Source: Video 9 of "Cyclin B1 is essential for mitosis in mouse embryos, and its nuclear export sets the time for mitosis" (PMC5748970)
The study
The authors follow early mouse embryos from a Cyclin B1 knockout line by time-lapse imaging, genotype each embryo afterwards, and inject mRNAs encoding wild-type or mutant Cyclin B1 to study its role in cell division.

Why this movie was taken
It is one of the add-back experiments. In a Cyclin B1 −/− embryo (label "-/-"), one blastomere was injected at the two-cell stage with mRNAs for wild-type mouse Cyclin B1–Venus and RFP-PCNA; the uninjected half (left side of the embryo) is the internal control. PCNA is nuclear: foci mark S phase, an even signal marks G1 or G2, and the nuclear signal disperses at nuclear envelope breakdown. Panels, matched to the figure: left, Cyclin B1–Venus projection; middle, RFP-PCNA projection; right, merge with transmitted light, single central plane (Venus green, PCNA red). Spinning-disk confocal, 63× objective. Printed clock, hours:minutes, 00:00 to 25:00; the frame count suggests about 10 min per frame. No scale bar is visible in the frames shown.

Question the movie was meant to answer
How do injected and uninjected cells of the same null embryo behave over time, in division and cell cycle stage?

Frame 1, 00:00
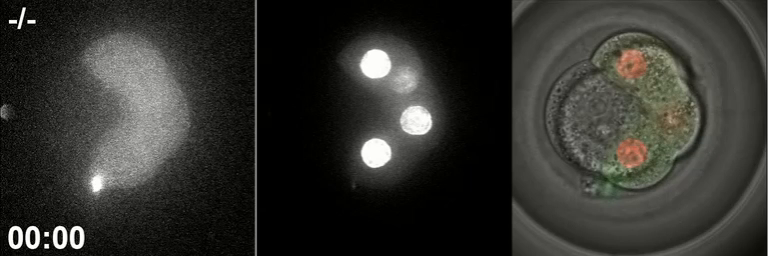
Cyclin B1 activates Cdk1 to drive cells from G2 into mitosis. In cycling cells it normally accumulates in the cytoplasm, enters the nucleus as mitosis begins, and is destroyed through APC/C so that cells can exit. A knockout embryo can start on maternal stores from the egg, so the test is whether its blastomeres keep dividing as those stores decline, and whether added Cyclin B1 changes that. Both halves share one genotype and one zona pellucida, which makes the uninjected half a close control.

The injected lineage is in interphase. Four PCNA-positive nuclei, one much dimmer and probably deeper, imply two divisions since injection at the two-cell stage. Their compact, round PCNA signal indicates intact envelopes. One nucleus looks mottled, suggestive of S phase, but saturation in two others hides any foci. Cyclin B1–Venus is weak and diffuse through this crescent of cells, without nuclear enrichment, as expected before mitosis. The intense spot at the embryo's edge is probably a polar body or fragment.

The uninjected half lacks both reporters, so its cycle stage cannot be read. It appears as a large, granular, undivided mass in the central plane, perhaps two overlapping blastomeres. It may already lag behind, but one frame cannot show arrest.

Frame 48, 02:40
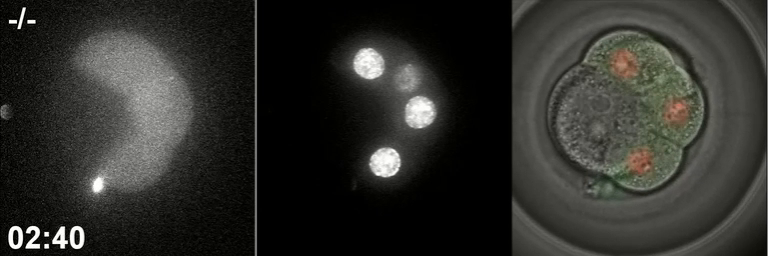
The injected lineage stays in interphase, and its nuclei are probably progressing through S phase. All four remain compact, with no sign of envelope breakdown or division. PCNA foci now stand out in the three bright nuclei, as expected when PCNA clusters at replication sites. The middle nucleus was already mottled at 00:00, supporting sustained replication there. In the other two, the falling signal lifts them out of saturation, so foci may have been unmasked rather than newly formed. The dimming could reflect bleaching or dilution or turnover of RFP-PCNA. Cyclin B1–Venus remains weak and diffuse, with neither a clear rise nor nuclear entry, which fits cells not yet preparing for mitosis.

The uninjected half also does not divide. It contains a smooth round outline only about two-thirds as wide as the injected nuclei, with a separate bright body beside it. The outline may be a nucleolus inside a larger, poorly visible nucleus, or a vacuole, so it does not show an intact nuclear envelope. Without PCNA, these cells cannot be staged. Because neither half divided in these hours, the interval does not yet separate arrest from ordinary interphase.

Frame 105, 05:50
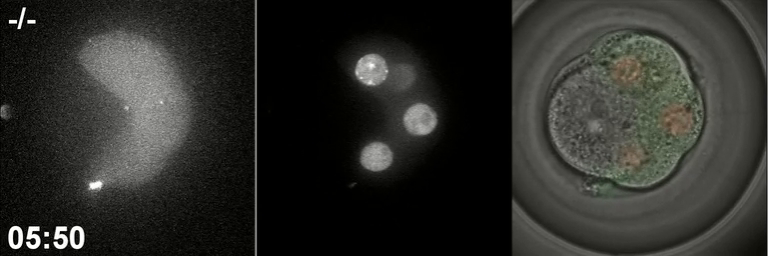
The injected cells are finishing DNA replication and moving one by one into G2. PCNA foci fade first in the middle nucleus, becoming an even signal by about 04:10, then in the lower nucleus by about 04:40 and the dim one by about 05:10. The upper nucleus lags: its foci become fewer and coarser, some at the nuclear rim, and only a few remain at 05:50. This resembles late S phase, when heterochromatin typically replicates. Dimming alone cannot explain the lost foci, because the upper nucleus keeps its own under the same imaging. All four nuclei stay intact, and Cyclin B1–Venus remains diffuse without nuclear enrichment, so mitotic entry has not begun.

The injected cells also flatten against each other, smoothing their scalloped outline. This suggests compaction, which normally starts at the eight-cell stage through E-cadherin adhesion.

The uninjected half remains rounded and undivided; its cycle stage is still unreadable.

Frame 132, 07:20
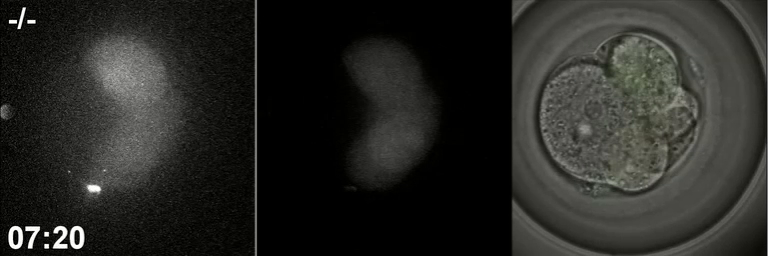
The injected lineage enters mitosis cell by cell. In each of the three well-seen cells, Cyclin B1–Venus briefly concentrates over the nucleus before or as PCNA leaks out: middle at 06:30, lower at 06:40 and upper at 07:10. This is the expected sequence as Cyclin B1–Cdk1 enters the nucleus and the envelope breaks down. PCNA has dispersed from the middle nucleus by 06:40, when the dim one is also lost, and from the lower by 06:50. The upper nucleus, last to finish S phase, loses its remaining foci by about 06:10, still holds PCNA at 07:10 and breaks down by 07:20.

At 07:20 Cyclin B1–Venus is lower in the earlier-entering cells but persists in the upper one. This matches APC/C-driven destruction in cells leaving mitosis while the upper cell is still early in it. Smaller outlines appear beside the middle cell from 07:10, suggesting cytokinesis, although PCNA-positive daughter nuclei have not yet re-formed. Mitotic rounding also undoes the earlier smoothing of the outline.

The uninjected half neither rounds up nor cleaves. Its small round outline persists, but this is too narrow to be assumed a whole nucleus. Absence of division fits continued interphase, possibly a G2 block, but its stage remains unproven.

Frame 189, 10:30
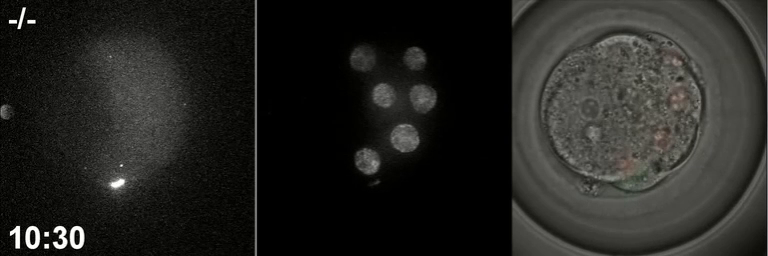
The injected lineage completes mitosis and returns to interphase. PCNA re-enters daughter nuclei from 07:30, first around the former middle cell, then in the lower cell by 07:50 and in the upper cell from 08:20, about an hour after each envelope breakdown. The upper cell's Cyclin B1–Venus falls from 07:20, reaches the level of its neighbours by 08:10 and is therefore lost just before its nuclei re-form, as expected when APC/C shuts off Cdk1. Across the lineage, this mitosis leaves Cyclin B1–Venus at roughly half its earlier level.

Six nuclei are distinct by 08:40 where there had been four. This confirms division, and two more daughters may be overlapped, deep or faint. The nuclei then enlarge and become mottled, first in the lower two from about 08:10–08:50. This suggests S phase after a short G1, typical of cleavage, although nucleoli can also make PCNA look uneven. Cyclin B1–Venus then stays low and diffuse.

As mitotic rounding ends, the injected cells flatten again, consistent with renewed compaction.

The uninjected half passes this whole round without rounding or cleaving, and its small round outline is unchanged. The contrast strengthens the case for failure to enter mitosis, probably at G2, though its stage is still unmarked.

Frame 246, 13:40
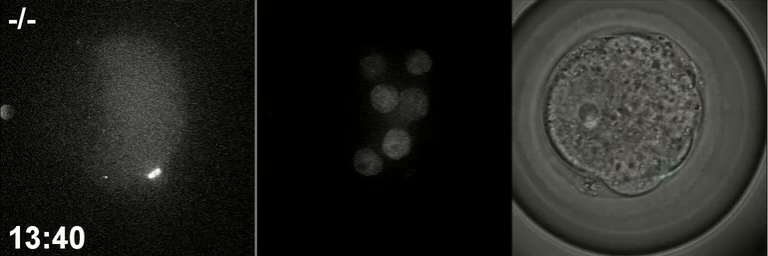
The injected lineage stays in interphase, with its six distinguishable nuclei intact and none dividing. Their mottled PCNA pattern persists past 11:30, supporting the earlier reading of S phase, then becomes finer and more even toward 13:40. In the previous cycle, nuclei became even only after passing through a stage of few, coarse foci. No such stage has appeared here, so these cells are more likely still replicating, with fine foci blurred by the weakening signal, than already in G2. The dimming probably combines bleaching with dilution or turnover of RFP-PCNA. Cyclin B1–Venus remains diffuse, without a clear rise or nuclear entry, which argues against imminent mitosis.

The Cyclin B1–Venus crescent fills out into a broader band as the injected cells lose their scalloped borders and press against the uninjected half. This fits continued compaction, probably with cells spreading over their large neighbour.

The uninjected half remains undivided and its small round outline persists at 13:40, so it shows no sign of entering mitosis. Without a cycle marker, G2 arrest is still an inference.

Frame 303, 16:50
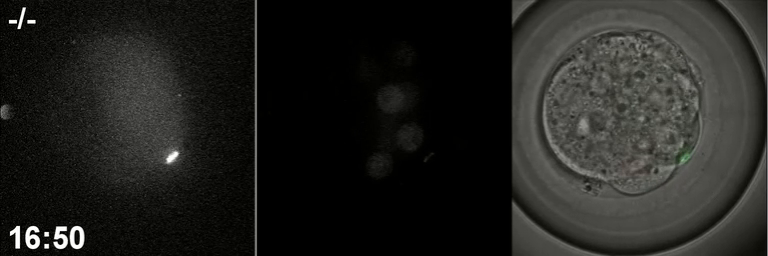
The injected lineage remains in interphase, and its two lower cells probably finish DNA replication. From about 15:00 their nuclei show a few coarse PCNA foci, some at the nuclear rim, as the late-replicating upper nucleus did in the previous cycle. One bright focus lasts to 16:10, then both nuclei turn even by 16:20–16:50. This sequence suggests late S phase followed by G2, although the signal is now faint enough to hide small foci.

The upper nuclei and one middle nucleus fade almost to background. Envelope breakdown would disperse PCNA abruptly, but this loss is gradual and Cyclin B1–Venus shows no nuclear enrichment, so mitosis is unlikely. Bleaching and reporter turnover probably contribute, and slight embryo rotation may carry those nuclei deeper.

The uninjected half still does not divide. Its small round outline remains, though blurred, beside the separate bright body that has been there since the start and that overlapped it from about 14:00. The changed appearance therefore comes from movement or focus and shows no cell-cycle event. Cell borders become more distinct around this half, hinting at weaker compaction or renewed rounding.

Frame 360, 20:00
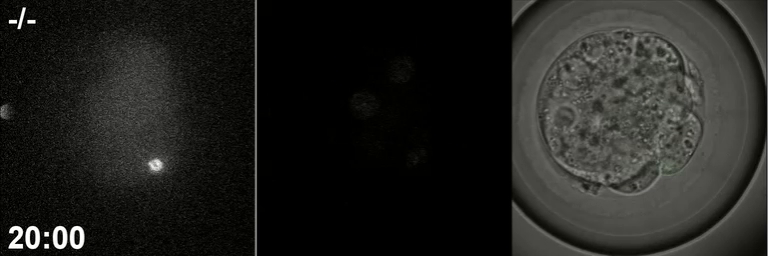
The injected lineage begins another asynchronous round of division, starting with its two lower cells. One lower nucleus is intact at 17:40, has lost most of its PCNA by 17:50 and is gone by 18:00, while its neighbours keep theirs. That abrupt, selective loss indicates envelope breakdown rather than bleaching. From 18:50 a rounded cell bulges out beside this site, and by 19:00–19:10 a small PCNA-positive nucleus lies within it, probably a re-forming daughter. The interval of just over an hour matches the first mitosis.

The lowest nucleus flattens and dims, then abruptly loses its PCNA at 19:30. In the same frame Cyclin B1–Venus rises by about a fifth over that nucleus, probably the same nuclear entry seen in the first round. No comparable entry can be resolved for the 17:50 breakdown, which lies near the bright fragment, itself turning from rod to ring. The two upper nuclei stay intact, so those cells remain in interphase.

The uninjected half remains undivided. Its small round outline separates from the neighbouring bright body by 19:30 and is clear again at 20:00. It has persisted while injected cells divided beside it, and the half shows no mitotic rounding or cleavage.

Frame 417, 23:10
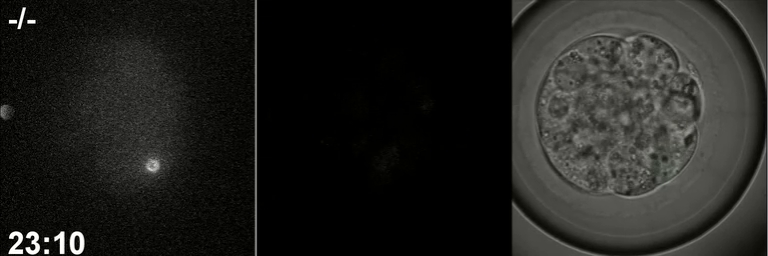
The injected lineage probably completes a second mitosis in its lowest cell while its upper cells stay in interphase. A new PCNA-positive nucleus appears near the base of the embryo at 20:40, about 70 minutes after the lowest nucleus lost its PCNA, and a second, fainter one lies below it from 21:10–21:20. The timing fits re-forming daughters, though one could descend from the neighbouring cell that divided earlier. The upper of this pair brightens and turns coarsely mottled by 21:30, which suggests replication foci, although a move closer to the focal plane could add to the brightness.

The two upper nuclei dim over these hours but do so gradually and stay round, so envelope breakdown is unlikely in those cells. Cyclin B1–Venus stays diffuse, without visible nuclear entry or destruction.

The outer cells flatten by 21:00–21:30, then bulge again with sharp borders from 22:00, suggesting mitotic rounding or unstable compaction.

In the uninjected half, the same small round outline persists to 23:10 without clear cleavage. That is consistent with interphase arrest, but the outline is too small to be taken for a nucleus, and new rounded outlines beside it could be overlapping cells or structures brought into focus.

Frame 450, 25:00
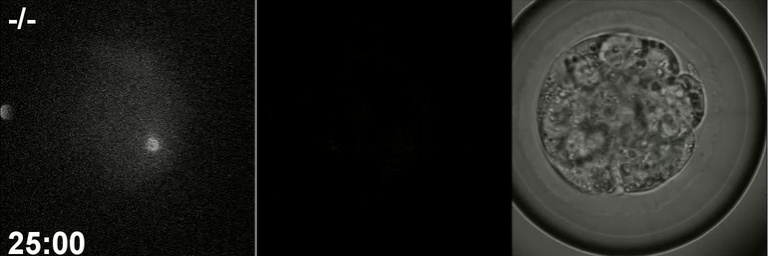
The embryo ends the movie with its cells still rearranging, but no division can be confirmed over this interval. RFP-PCNA has faded almost to background, and Cyclin B1–Venus remains a faint, diffuse band without nuclear entry or a sudden loss, so the injected cells can no longer be staged. They keep bulging with sharp borders, which fits mitotic rounding, loose compaction or declining health.

On the uninjected side, a large round outline containing dark, nucleolus-like spots is clear from about 23:20 to 24:00. It is slightly wider than the injected nuclei were, carries no PCNA signal, and is the best candidate in the movie for an interphase nucleus in a null cell, although a clear oval inside it at 24:00 leaves a vacuole possible. The smaller outline below it is the one followed from the start. From 24:20 other rounded outlines appear along the top as these shift or blur, and the bright fragment drifts too, so rolling or cell movement is likelier than cleavage.

The firmest contrast remains the round from 06:30 to 08:20: injected cells divided while their null neighbours did not. That supports a Cyclin B1 requirement for mitotic entry, though G2 arrest is unproven here.

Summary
Cyclin B1 activates Cdk1 to drive mitotic entry, and its APC/C-driven destruction permits exit. At 00:00, four PCNA-positive nuclei show that the injected lineage had already divided twice since injection. These cells showed replication foci by 02:40 and lost them one by one between about 04:00 and 06:10, consistent with G2. From 06:30 to 07:20 they entered mitosis asynchronously; in three of them Cyclin B1–Venus briefly concentrated over the nucleus before or as PCNA leaked out. Cyclin B1–Venus then fell to about half, and daughter nuclei re-formed from 07:30 to 08:20, about an hour after each envelope breakdown. Six were distinguishable afterwards. A long interphase followed, with late-S-type foci in the lower cells from about 15:00 to 16:10. The embryo's outline smoothed by 13:40, consistent with compaction. Two lower cells then lost their nuclear PCNA abruptly, at 17:50 and 19:30, and new small nuclei appeared at about 19:00 and 20:40, so a second round of division very probably occurred. The uninjected cells showed no mitotic rounding or clear cleavage. By 25:00 the cells were bulging and rearranging, and their stages were unreadable.

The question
The movie answers partly: clearly for division, weakly for cell cycle stage. Injected cells complete S phase, G2 and mitosis (05:50 to 08:20), re-form nuclei and probably begin another round, while their uninjected null neighbours show no clear cleavage. The smaller injected cells already flank a large uninjected mass at 00:00, so the division difference may have begun before filming. The shared embryo makes general ill health an unlikely cause and supports rescue by Cyclin B1–Venus. A round outline persists in the uninjected half, but it is only two-thirds as wide as the injected nuclei and may be a nucleolus or vacuole; a nucleus-sized outline with nucleolus-like spots appears only from 23:20. Interphase is therefore inferred mainly from the lack of rounding and cleavage. Lacking PCNA, these cells cannot be placed in G2, and a single plane could hide divisions. In a companion movie (Video 2), both cells of a null embryo divide by about 11:00 and the four nuclei then stay in interphase to 20:20, which agrees but ends before a long arrest can be proved. One rescued embryo cannot establish how reproducible this is.

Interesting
1. In the first round, mitotic entry was tighter than S-phase exit: foci disappeared over about two hours, but envelopes broke down within about 50 minutes. The second round does not repeat this. Two lower cells lost their foci at about the same time but broke down 100 minutes apart. Cyclin B1–Venus did not rise beforehand in either round, although bleaching could mask accumulation. A shared Cyclin B1 threshold time is therefore not supported. Confidence is low: few cells, with late foci hard to score. Varying the mRNA dose while tracking PCNA would test this.

2. The smooth outline at 13:40 suggests that undivided null cells can join compaction, so adhesion may follow developmental time rather than cell number. In myosin-mutant embryos, morphogenesis also continues on time despite failed cleavages (PMC8096435). Confidence is moderate for smoothing and low for true participation. Membrane labelling and E-cadherin imaging in three dimensions would test it.

3. The lower cells re-entered mitosis after about 10 to 12 hours, with Cyclin B1–Venus at less than half its level before the first division. In wild-type embryos 5.5 hours separate the last division of the fourth wave from the first of the fifth, and the fourth wave itself lasts about 4 hours (PMC8096435), so this interphase is not clearly prolonged. Low Cyclin B1 may thus suffice for a second division, but bleaching makes the true level uncertain. Confidence is low. Sparser imaging, wild-type controls and late Cyclin B1 reinjection would test it.

